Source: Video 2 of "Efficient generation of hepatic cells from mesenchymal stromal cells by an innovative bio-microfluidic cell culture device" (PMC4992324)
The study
The authors built a microfluidic device with a large, transparent, continuously perfused culture chamber. They grow mouse bone marrow mesenchymal stromal cells (MSCs, from C57BL/6J mice) in it, expose them to a hepatic induction protocol, and compare them with MSCs in an ordinary static dish.

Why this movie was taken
To follow cell morphology in the device in real time during induction. The protocol is step-1 medium (HGF, bFGF, nicotinamide) for 7 days, then step-2 medium (oncostatin M, dexamethasone, insulin-transferrin-selenium) for 2 weeks, with medium flowing at 100 µl/hour. It is a single-panel time-lapse by light microscopy of unlabelled cells; no fluorescent marker is mentioned, so colour tints report nothing specific. A printed label gives the day of hepatic differentiation; it is hard to read (the first may be "2 day" or "-2 day", the last possibly "16 day" or "10 day"). The frame interval is not stated. Scale bar 100 µm.

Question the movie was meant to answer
What do the shape, arrangement and density of MSCs look like over the course of hepatic induction in the perfused device, and do they change?

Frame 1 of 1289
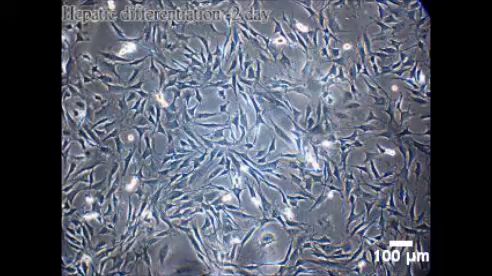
These mouse bone marrow stromal cells grow as an adherent, migratory population, gripping the chamber floor through integrin adhesions and pulling themselves into shape with actin stress fibres. Slow perfusion renews their nutrients and carries off waste and secreted factors. The experiment asks whether they give up this mesenchymal form under hepatic induction: HGF, bFGF and nicotinamide first, which in other work support survival, growth and early hepatic commitment, then oncostatin M, dexamethasone and ITS, which promote hepatocyte-like maturation. A hepatocyte-like shift would make cells broader, polygonal and closely apposed; mouse of this shape change, from fibroblast-like to cuboidal, has been described for MSCs under the same two-step recipe (PMC4709909).

At this point the population still looks typically mesenchymal. Most cells are slender spindles or small stellate cells with tapering processes, and neighbours line up in streams that converge near the centre, probably through contact guidance. The layer is well populated but not sealed, with cell-poor spaces between the strands. Some of these may hold very thin, spread cells: near the lower edge, one broad, flat cell with a visible central body is bordered by spindles, so the starting population is mixed. Scattered phase-bright, rounded cells are weakly attached, dividing or dying; one frame cannot say which. The label reads "-2 day", so this is the pre-induction baseline.

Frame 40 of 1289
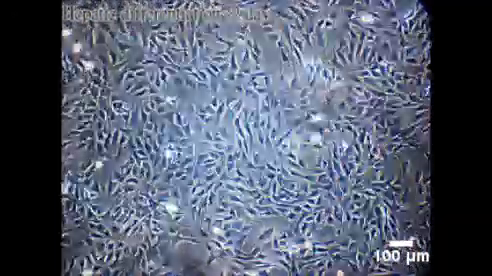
The stromal cells are filling the chamber floor, most likely by proliferating as well as migrating. More cell bodies now share the same area, the spaces between the strands have narrowed, and individual cells look shorter and more tightly packed. Crowding alone would do this, since each cell has less floor to spread on; image softening also hides the finest processes, so part of the shortening may be apparent.

The cells are highly motile: a new picture seems to come only about every 80 minutes, judging from the day labels, and by then most have moved too far to be matched. The rounded, phase-bright cells keep appearing at new places, which fits cells rounding up to divide, since a division would show in only one picture or two; detached cells drifting in the flow would look similar. Streams also reorganise, with aligned groups now curving through the centre. The broad flat cell near the lower edge persisted at first, but can no longer be picked out among the spindles.

The cells remain elongated, with no polygonal sheet, so this is expansion toward confluence rather than hepatocyte-like change. The label still reads "-2 day", so induction has not begun.

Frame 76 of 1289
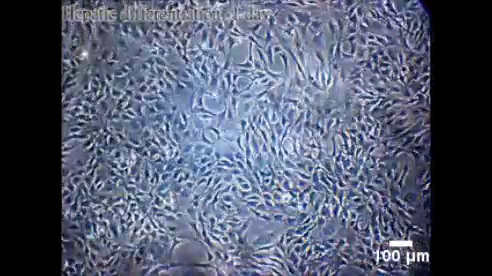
The stromal cells are closing the layer before induction starts, then largely hold their places. The label has gone from "-2 day" to "-1 day", so this is a pre-induction baseline in which the hepatic factors are not driving shape.

Spindles occupy the cell-poor gap toward the right edge early on, probably through migration and division, and packing is near confluent. After that the cells rearrange far less from one picture to the next than they did earlier on day -2, when nearly all of them turned over. Growing contacts could slow them, but so abrupt a pause in cells that are not yet crowded could also be a passing stress such as cooling, or pictures taken closer together. Phase-bright rounded cells have dwindled from a dozen or so to very few, which fits less division or perfusion clearing loose cells; one lower-central bright cell stayed put for some time, then dimmed, as if flattening or leaving.

Near the centre, spindles curve around smooth oval areas, either thinly spread cells or bare floor, and these also stay in place. A broad flat cell with a central body is visible again near the lower edge, so its earlier apparent loss was probably blur. The cells remain mostly short spindles.

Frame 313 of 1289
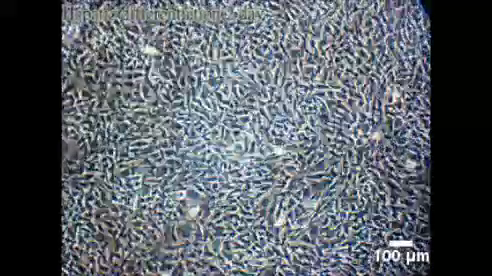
The stromal cells first stretch into long parallel streams, then multiply into a sealed, crowded layer of short cells. During day -1 the cells abruptly become longer and more mobile, and local alignment nearly doubles to its highest level, as expected of motile spindles guided by their neighbours. The change falls between two pictures, so a time gap or better focus may sharpen it. The smooth open patches are then covered, and are gone by about the end of day 0.

As the "0 day" label appears, some two dozen cells are rounded and bright across the field for a few hours, then become scarce again. A wave of division, cells loosened by handling or a medium change, or drifting cells would all fit. Density climbs steeply from then into day 1, so most of the crowding overlaps the start of induction. bFGF and HGF, mitogenic for MSCs in other work, may contribute, though the cells were already growing.

On day 1 the pattern of streams breaks abruptly, probably a gap in time or a moved field. Through days 1 and 2 density changes little, as contact inhibition would predict, while cells shorten and alignment falls to less than half its peak. They lie in small patches of mixed direction, with no polygonal sheet.

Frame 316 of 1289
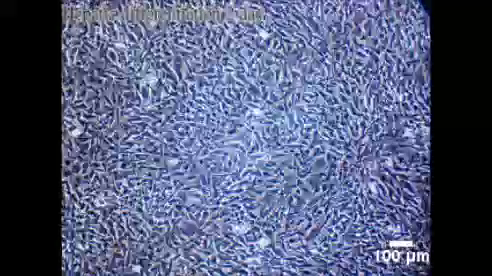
The stromal layer stays confluent and mesenchymal on day 2, and its cells are still moving fast. Individual cells can hardly be matched with the picture before, but this is usual at this stage: pictures come roughly 80 minutes apart, and a slender cell needs to move only about its own width in that time to lose its match. The larger pattern survives. Oblique spindles below the right-hand focus and a smooth patch to its left both have counterparts just before, so this is most likely the same field, perhaps after a slightly longer pause or with the illumination changed. Nothing here requires a sudden response to the induction factors.

Spindles near the right edge now fan out more clearly from a common focus, with longer parallel cells below it. Crowded, elongated cells often form such points where differently aligned domains meet; local traction pulling neighbours inward could also do it. Smooth patches beside the focus and lower down may be broad, flat cells or thin spots, so the layer is not uniformly packed. Cells remain slender and there is no polygonal sheet, so no hepatocyte-like shift is evident.

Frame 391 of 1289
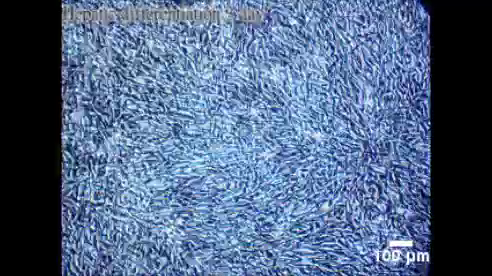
The stromal cells are packing tighter and lining up into longer parallel domains, becoming more ordered while staying mesenchymal. Slender cells now run side by side across the centre and lower field, where orientations were more mixed. The fan near the right edge persists for much of the interval, then blurs into its surroundings. Contact guidance and steric crowding probably drive this: elongated cells with nowhere to spread turn parallel to their neighbours. They are less aligned than the looser, longer cells of day -1, so order is being rebuilt in a crowded layer.

The smooth patches fill in early, so they were probably thin spots or flat cells that spindles covered. Bright rounded cells are numerous late on day 2, then become fewer. A burst of division slowing with contact would fit, but so would loose cells washed away by perfusion.

The label has moved from "2 day" to "3 day", so the cells are about midway through step 1. HGF and bFGF may support growth, but no polygonal, hepatocyte-like sheet has formed.

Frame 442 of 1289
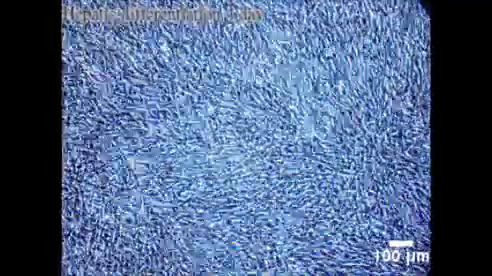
The stromal cells are beginning to jam: as day 3 passes into day 4 they move less between pictures, so more of the pattern can be followed from one to the next, while the layer stays crowded and mesenchymal. The parallel domains grow more distinct, with cells running lengthwise through the lower centre and steeply along the right side. Neighbour contacts probably now limit both crawling and turning, since an elongated cell in a full layer can move only if its neighbours yield. Cell bodies look finer and more closely packed, but blur and compression account for much of this.

Pale patches scattered through the layer early in the interval become scarce. A compact bright body on the left then appears and stays in place for some hours before fading. Its persistence argues against a cell simply drifting through in the perfusate; a rounded cell or small clump held on the layer, perhaps dying, is more likely, and debris is possible.

The slowing comes while HGF, bFGF and nicotinamide are still scheduled, so step-2 factors cannot have begun it. Spindles dominate, with no sign of a polygonal, hepatocyte-like sheet.

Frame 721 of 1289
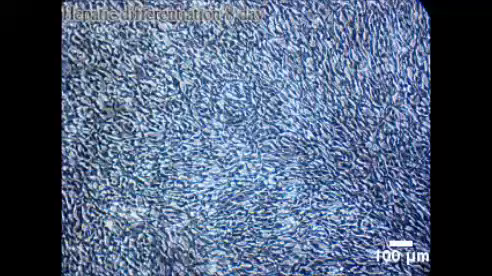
The stromal layer comes almost to a standstill between days 4 and 8. Cells first slip about 4 to 5 µm past their surroundings in four hours; by day 7 they move about 0.5 µm, close to the smallest shift that can be detected. The domains freeze with them, lengthwise through the lower centre and steep along the right. Crowding is the likeliest cause, since cells in a full layer cannot move without displacing neighbours, perhaps helped by stronger adhesion to matrix they deposit. The slowing develops mostly during days 4 to 6, so step-2 factors did not start it.

Cells on the left and upper centre now look shorter and plumper, many of them oval or bent with clear outlines, while those on the right and lower centre keep their elongated order. This shows on day 7, when the switch to oncostatin M, dexamethasone and ITS is due, because the labels count from a day 0. The factors could therefore contribute, but prolonged step-1 exposure, crowding or a focus change would look similar.

The few bright rounded cells seen earlier on day 7 soon disappear. This is at most a partial shape change, without a polygonal sheet.

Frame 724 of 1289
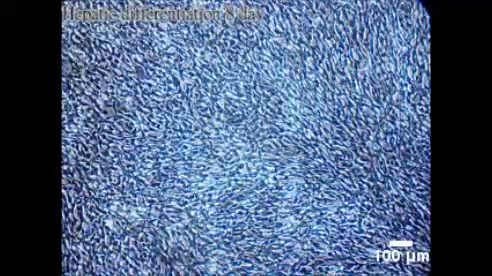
The stromal layer does not visibly respond as day 8 begins: the same cells hold their places and outlines. A curled cell near the upper left and a pale cell with a dark margin further in can both be matched, and the surrounding domains keep their directions. The shift in brightness and tint spans the field without cells moving past one another, so it is illumination rather than physiology.

This stability is expected, because little more than an hour or so separates these pictures and the layer is already jammed. Counting from day 0, step 2 is about a day old if the switch was on schedule. Oncostatin M acts through gp130 and STAT3, and dexamethasone through the glucocorticoid receptor. In other cells these change transcription first, and remodelling of the cytoskeleton and junctions usually takes many hours to days. No detachment or contraction of the layer is visible.

The short, oval cells on the left persist among spindles, so they are not a one-frame artefact, but they still form no polygonal sheet.

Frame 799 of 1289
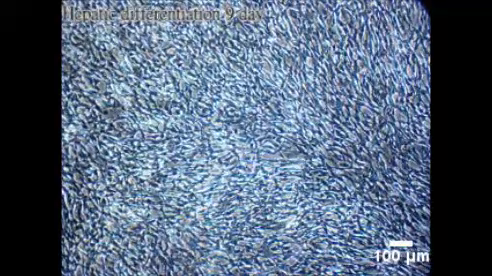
The stromal layer holds its confluent, domain-patterned order as the label passes from "8 day" to "9 day", in about the second day of step 2 if the switch was on schedule, but small smooth areas are becoming visible among the spindles. One on the left, with a dark central spot, is faint at first, becomes distinct late on day 8 and then stays in place, so it is not flicker. Similar pale ovals are now scattered through the upper left and along the right side, some with spindles curving around them.

These could be cells spreading and flattening, perhaps an early response to oncostatin M and dexamethasone, or thin spots where neighbours have pulled apart or a cell has been lost. Softer focus, lower contrast and compression in the latest frames exaggerate their smoothness, so their number is uncertain.

The cells scarcely move, and the parallel cells through the lower centre and right side keep their directions, while the short, oval cells on the left persist. Any change is therefore local and gradual, with no polygonal sheet.

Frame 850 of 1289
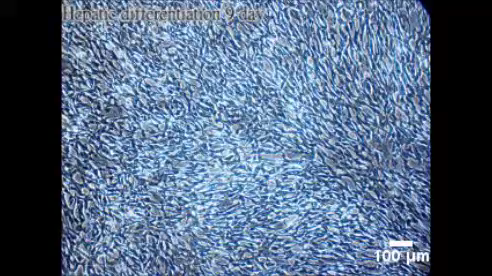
The stromal layer stays jammed and mesenchymal through this part of day 9, about two days into step 2 if the medium was switched on schedule. The domains keep their directions, with lengthwise cells through the lower centre and steep, parallel spindles along the upper right, so neighbour contacts still prevent large-scale rearrangement.

The smooth area on the left neither widens nor fills in, and its dark spot stays put before becoming less distinct; a curled cell nearby also persists. An opening tear should grow, and a gap between motile cells should close, so a flat cell held among its neighbours, or something stuck to the layer, now seems likelier. Many of the other pale ovals become less obvious as cell outlines sharpen, so I probably overstated their number at frame 799.

Oncostatin M and dexamethasone may already be changing transcription, which unlabelled images cannot show. Any such change has not yet produced a polygonal sheet.

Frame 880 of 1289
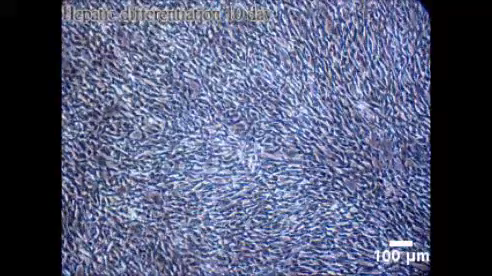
The stromal layer enters day 10, about three days into step 2 if the switch was on schedule, still as a confluent, domain-patterned mesenchymal sheet. Early on day 10 the cells barely move. Then the fine texture changes abruptly together with the illumination: several pale, plump cells near the left margin lose their outlines and the curled cell becomes hard to find, while cells there look slimmer. The large domains and a few pale ovals still match, so this is the same field, probably after a refocus or short time gap rather than a sudden reshaping. The plump, oval cells I described may therefore have been partly focus-dependent.

The dark smudge on the left holds its place as surrounding detail changes, which favours something stuck to the layer or in the light path over a flat cell. A small bright patch newly persists near the centre and could be rounded cells, a clump or debris.

Spindles remain dominant; oncostatin M and dexamethasone have produced no polygonal sheet.

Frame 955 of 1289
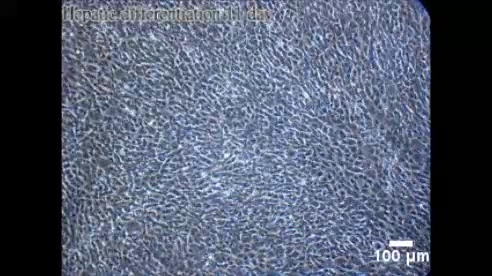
The stromal layer may be starting to leave its spindle form as day 10 passes into day 11, about four days into step 2 if the switch was on schedule. Across the left and upper centre, many slender parallel cells give way to shorter, angular ones with dark bodies and thin bright borders, making a mesh. An early contrast or focus shift during day 10 accounts for part of this, but the mesh keeps developing afterwards under similar illumination.

In other hepatic cultures, oncostatin M and dexamethasone promote cell-cell junctions and cortical actin, which could shorten cells and draw borders together; crowding or lateral compression might look similar. Lengthwise alignment through the lower centre survives but weakens, so the change is uneven and not yet a clear hepatocyte-like sheet.

The smooth area on the left now has bright borders like its neighbours, so a flat cell or thin spot is likelier than the stuck debris I favoured at frame 880. The central bright patch disperses, as loose cells or debris would.

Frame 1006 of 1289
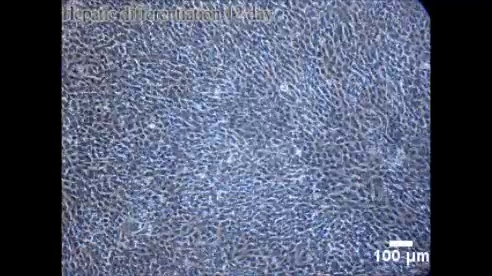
The stromal layer is loosening from its jam as day 11 passes into day 12, about five days into step 2 if the switch was on schedule. Cells again shift past their neighbours, by about 2 to 2.5 µm in four hours, the most since about day 5, while the shorter-celled mesh persists. The mesh therefore outlasts a momentary focus shift, and right of centre compact dark bodies with thin bright borders look most net-like around the change of day, then soften as the image blurs.

The old domains are starting to turn. Cells still run lengthwise through the lower centre and steeply along the upper right, but those at the far left and lower right now lie some 15 degrees flatter than early on day 11. Shortened cells may be freer to swing round, and oncostatin M and dexamethasone could be altering contractility or adhesion; handling of the chamber or medium is another possible trigger.

A smooth, rounded area at the lower left sharpens during day 11 and stays put before blurring, which fits a flat cell or thin spot held among its neighbours. Bright round bodies appear at changing sites, mostly briefly, as dividing, shed or drifting cells would. No gaps open, and there is no uniform polygonal sheet.

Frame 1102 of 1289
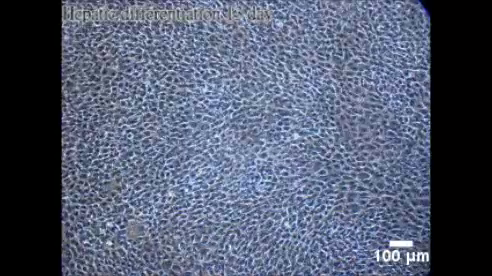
The stromal layer is changing both shape and direction: spindles give way to a cobblestone-like mesh, and the old domains swing round, as day 12 gives way to day 13, about six days into step 2 if the switch was on schedule. Short, angular cells with dark bodies and thin bright borders fill most of the left side and upper field. Along the upper right, spindles that stood steeply have shortened and now lie within about 20 degrees of the flow of cells across the centre, a turn of some 40 degrees in under two days; the far left turns by a similar amount.

Cells move only about 10 µm from their places over this time, so most turn or reshape where they sit rather than flowing in as a stream. Losing elongation along one axis would leave a cell free to extend along another. Oncostatin M and dexamethasone may favour cortical actin and junctions over stress fibres, but fibroblasts that lose motility can turn compact without induction (PMC8478414), and a brightness shift sharpens the mesh.

The rounded area at the lower left persists and gains a bright rim before turning grainy, which still fits a flat cell or thin spot. Small bright bodies beside it may be rounded or dying cells. Shape alone cannot show hepatic function.

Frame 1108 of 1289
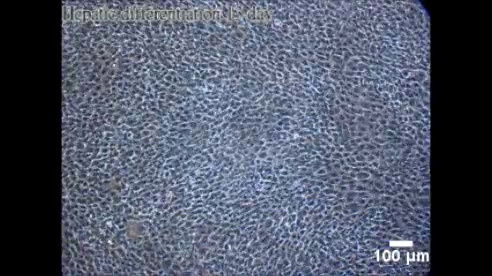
The stromal layer holds its cobblestone-like mesh without visibly advancing over these few frames on day 13. Right of centre, an oval cell with a complete bright rim and a smaller one to its left can both be matched, along with the bands of cells around them. The dimming and softer borders span the field, so they reflect illumination and compression rather than loosening junctions.

This short-term stability, over roughly an hour or two, fits cells held by crowding and neighbour contacts, perhaps reinforced by cortical actin and junctions under oncostatin M and dexamethasone. Many cells here are still stretched along a shared axis, so this is not a uniform polygonal sheet. That axis now lies across the chamber rather than along the steep lines of the earlier right-hand domain, so the mesh is not simply a shortened copy of the old order.

The small bright bodies at the lower left stay beside the rounded area, but so short an interval cannot tell attached cells from debris about to be carried off by the perfusate.

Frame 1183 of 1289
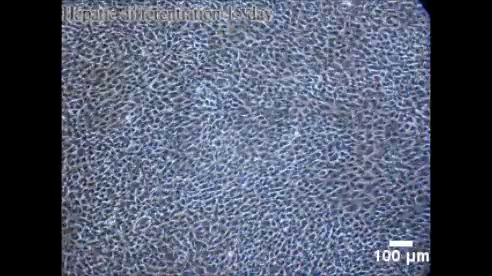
The stromal layer reaches its least elongated, most cobblestone-like state on day 14, then begins to line up again as day 15 starts, about eight days into step 2 if the switch was on schedule. Compact dark bodies with thin bright borders fill the left side, while lower-centre and right-hand cells remain more stretched. The turning of the domains continues slowly: the upper-right cells flatten by another ten degrees or so. Borders brighten late in the interval together with the whole field, so part of the crispness is optical. Oncostatin M and dexamethasone may be maintaining cortical actin and cell-cell junctions, but crowding alone could hold these shapes, and hepatic function cannot be read from them.

The grainy patch at the lower left fades and an oval with a bright rim appears in its place, supporting a broad cell held among its neighbours. The small bright bodies beside it soon vanish, so they were probably loosely held. Another bright cluster appears late on the upper left and stays briefly, perhaps rounded cells or debris. No gaps open, so the layer remains sealed.

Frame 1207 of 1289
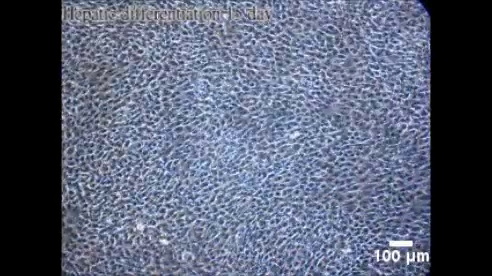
The stromal layer remains a crowded, cobblestone-like mesh on day 15, about eight days into step 2, while a few cells at the lower left are probably rounding up, perhaps dying or being pushed out. A diffuse bright patch emerges at or beside the rimmed oval, becomes compact, and stays almost in place as the oval is lost from view. A second body appears nearby later and also persists, so neither is simply drifting in the perfusate.

The day labels imply a new picture about every 80 to 90 minutes, so the first body has lasted at least four hours. Mitotic rounding in cultured mammalian cells usually takes about an hour and should fill only one picture or so; death, extrusion or a trapped clump fits better. No gap opens around them, so neighbours appear to keep the layer sealed.

Elsewhere, short cells on the left and stretched cells through the lower centre keep their pattern. Oncostatin M and dexamethasone, or crowding, could be maintaining it, with no clear further hepatocyte-like advance.

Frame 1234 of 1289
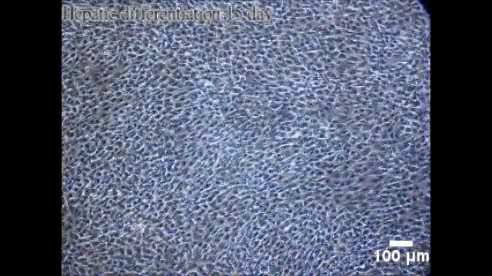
The stromal layer is probably losing or reabsorbing the two rounded cells at the lower left while staying sealed around them. Both bodies stay compact and bright at first, then dim in place: the second shrinks to a faint trace and is lost, while the first spreads into a diffuse, pale patch that is still there at the end. A cell swept off whole by perfusion should vanish in one step, so gradual fading fits a dying cell whose membrane fails, letting its refractive contents leak away. Re-flattening into the layer, or a clump breaking up, would look similar, and a contrast shift midway exaggerates the dimming. No gap opens, so neighbours probably close in beneath.

Elsewhere the cobblestone-like mesh holds, with short, angular cells on the left and stretched, aligned ones through the lower centre and right. The label still appears to read "15 day". Oncostatin M and dexamethasone, or crowding alone, may be maintaining this mixed form, with no clear further hepatocyte-like advance.

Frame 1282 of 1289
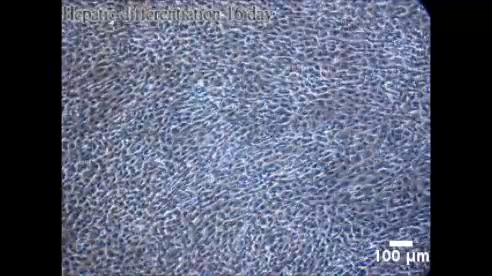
The stromal layer settles into aligned, stretched cells in its left-centre and upper centre as day 15 gives way to day 16, about nine days into step 2 if the switch was on schedule, but along a different axis from before. Short, angular cells there form a mesh through late day 15; then many look longer and lie side by side, with borders drawn into parallel lines. Before the cobblestone phase these left-centre cells sloped the opposite way, and the upper-centre cells stood much steeper. Blur exaggerates the lines at the end, but alignment is already clear while outlines are crisp.

The cells therefore have not simply relaxed back to their old arrangement. Shortened cells probably re-extended along a new shared direction through contractile actin and contact guidance, which suggests that the cobblestone form was a passing, softer state rather than settled hepatic polarity. Oncostatin M and dexamethasone may still be acting on genes that shape does not reveal.

The pale remnant at the lower left fades, and a small bright body near it is brief, without a gap opening. A bright spot in the upper centre stays put and shrinks, so it is probably attached cells or debris. The far left keeps shorter cells, so the layer is sealed, dense and mixed.

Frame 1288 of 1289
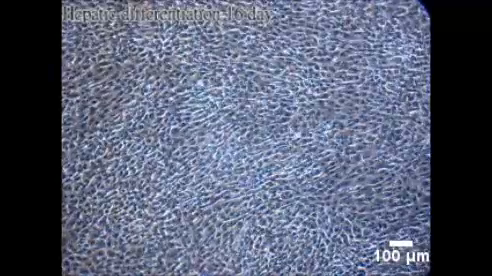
The stromal layer ends the movie as a sealed, crowded sheet in which aligned, stretched cells sit beside shorter, angular ones, with no real advance over these last few frames on day 16. Outlines sharpen across the whole field at once, which is compression rather than cells remodelling. The parallel cells in the left-centre and upper centre stay side by side in the crisper view, so their alignment was not a product of blur. A hooked bright border near the right edge holds and then becomes fainter, at most a small local change.

Contractile actin, contact guidance and crowding are probably still setting cell shape. Over the movie, the clearest changes were filling of the floor, ordering into domains, near-standstill by day 7, and during step 2 a partial shortening in which the domains lost their old direction and re-formed along a new one; a uniform polygonal, hepatocyte-like sheet never formed. On schedule, step 2 should run to about day 21, so the movie stops before induction is complete. Hepatic genes could already be active, but unlabelled shape cannot show that.

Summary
Mouse bone marrow MSCs anchor to the chamber floor, crawl and probably divide until contacts with neighbours limit their shape and movement, while perfusion renews medium and factors. On day -2 (frame 1) they are spindles and stellate cells with open floor between them. On day -1 (frames 94 to 130) they stretch into long, strongly aligned streams, the most ordered state of the movie. Through days 0 and 1 they crowd into a sealed layer, and by day 2 (frame 313) they are short and poorly aligned. Parallel domains re-form by day 4 (frame 442) as movement slows, and from day 7 to early day 10 (frames 650 to 868) the layer is nearly still, with local shifts near 0.5 µm in four hours. From day 10 movement resumes. Between days 11 and 14 cells become shorter and angular, making a cobblestone-like mesh (frames 955 to 1150), plausibly through stronger cortical actin and junctions, or through packing. Meanwhile the old domains turn, and by day 16 (frame 1288) many cells are stretched again along a new axis. No sealed region visibly opens.

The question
The movie answers this partly. Density and arrangement change clearly: sparse spindles (frame 1) become a confluent layer (frame 313) that is still sealed at day 16 (frame 1288). Much of the filling precedes or overlaps early induction, so it need not be caused by it. Shape changes less certainly. Cells look shorter and more polygonal at frame 1102 than at frame 850, but optical shifts near frames 870 and 895 turned pale bodies with dark outlines into dark bodies with bright borders, which can mimic cobblestone. Local alignment, a rough guide to elongation, goes on falling to day 14 after those shifts, so part of the change is probably real. It then rises again, and no uniform hepatocyte-like sheet forms. Without an uninduced or static control, or days 17 to 21, the cause and endpoint remain open.

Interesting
The layer jams before step 2, slowing from day 3 and nearly still by day 7, then moves again from day 10. I am confident of the slowing, less sure why it ended: motion returns together with an abrupt optical change, so handling or a medium change could have triggered it as well as step-2 factors. Tracking labelled nuclei with and without oncostatin M and dexamethasone would test it.

Domains reorient during the cobblestone phase. On the upper right the shared axis turns by about 65 degrees between days 11 and 16, while cells shift only some 10 µm from their places in each half of that period. They probably round up slightly and re-extend in a new direction, rather than flow. Confidence is moderate, because focus affects outlines. Fibroblasts can turn compact in still layers without induction (PMC8478414). Focus stacks with actin, E-cadherin and ZO-1 staining, plus albumin and HNF4α, would separate shape from hepatic fate.

Two bright bodies at the lower left persist for hours and fade without a gap (frames 1189 to 1234), the first where a broad, flat oval had sat since about day 11. They could be dying cells extruded while neighbours close beneath. Confidence is low, as clumps look similar. A live caspase-3 reporter with membrane and nuclear labels would decide.

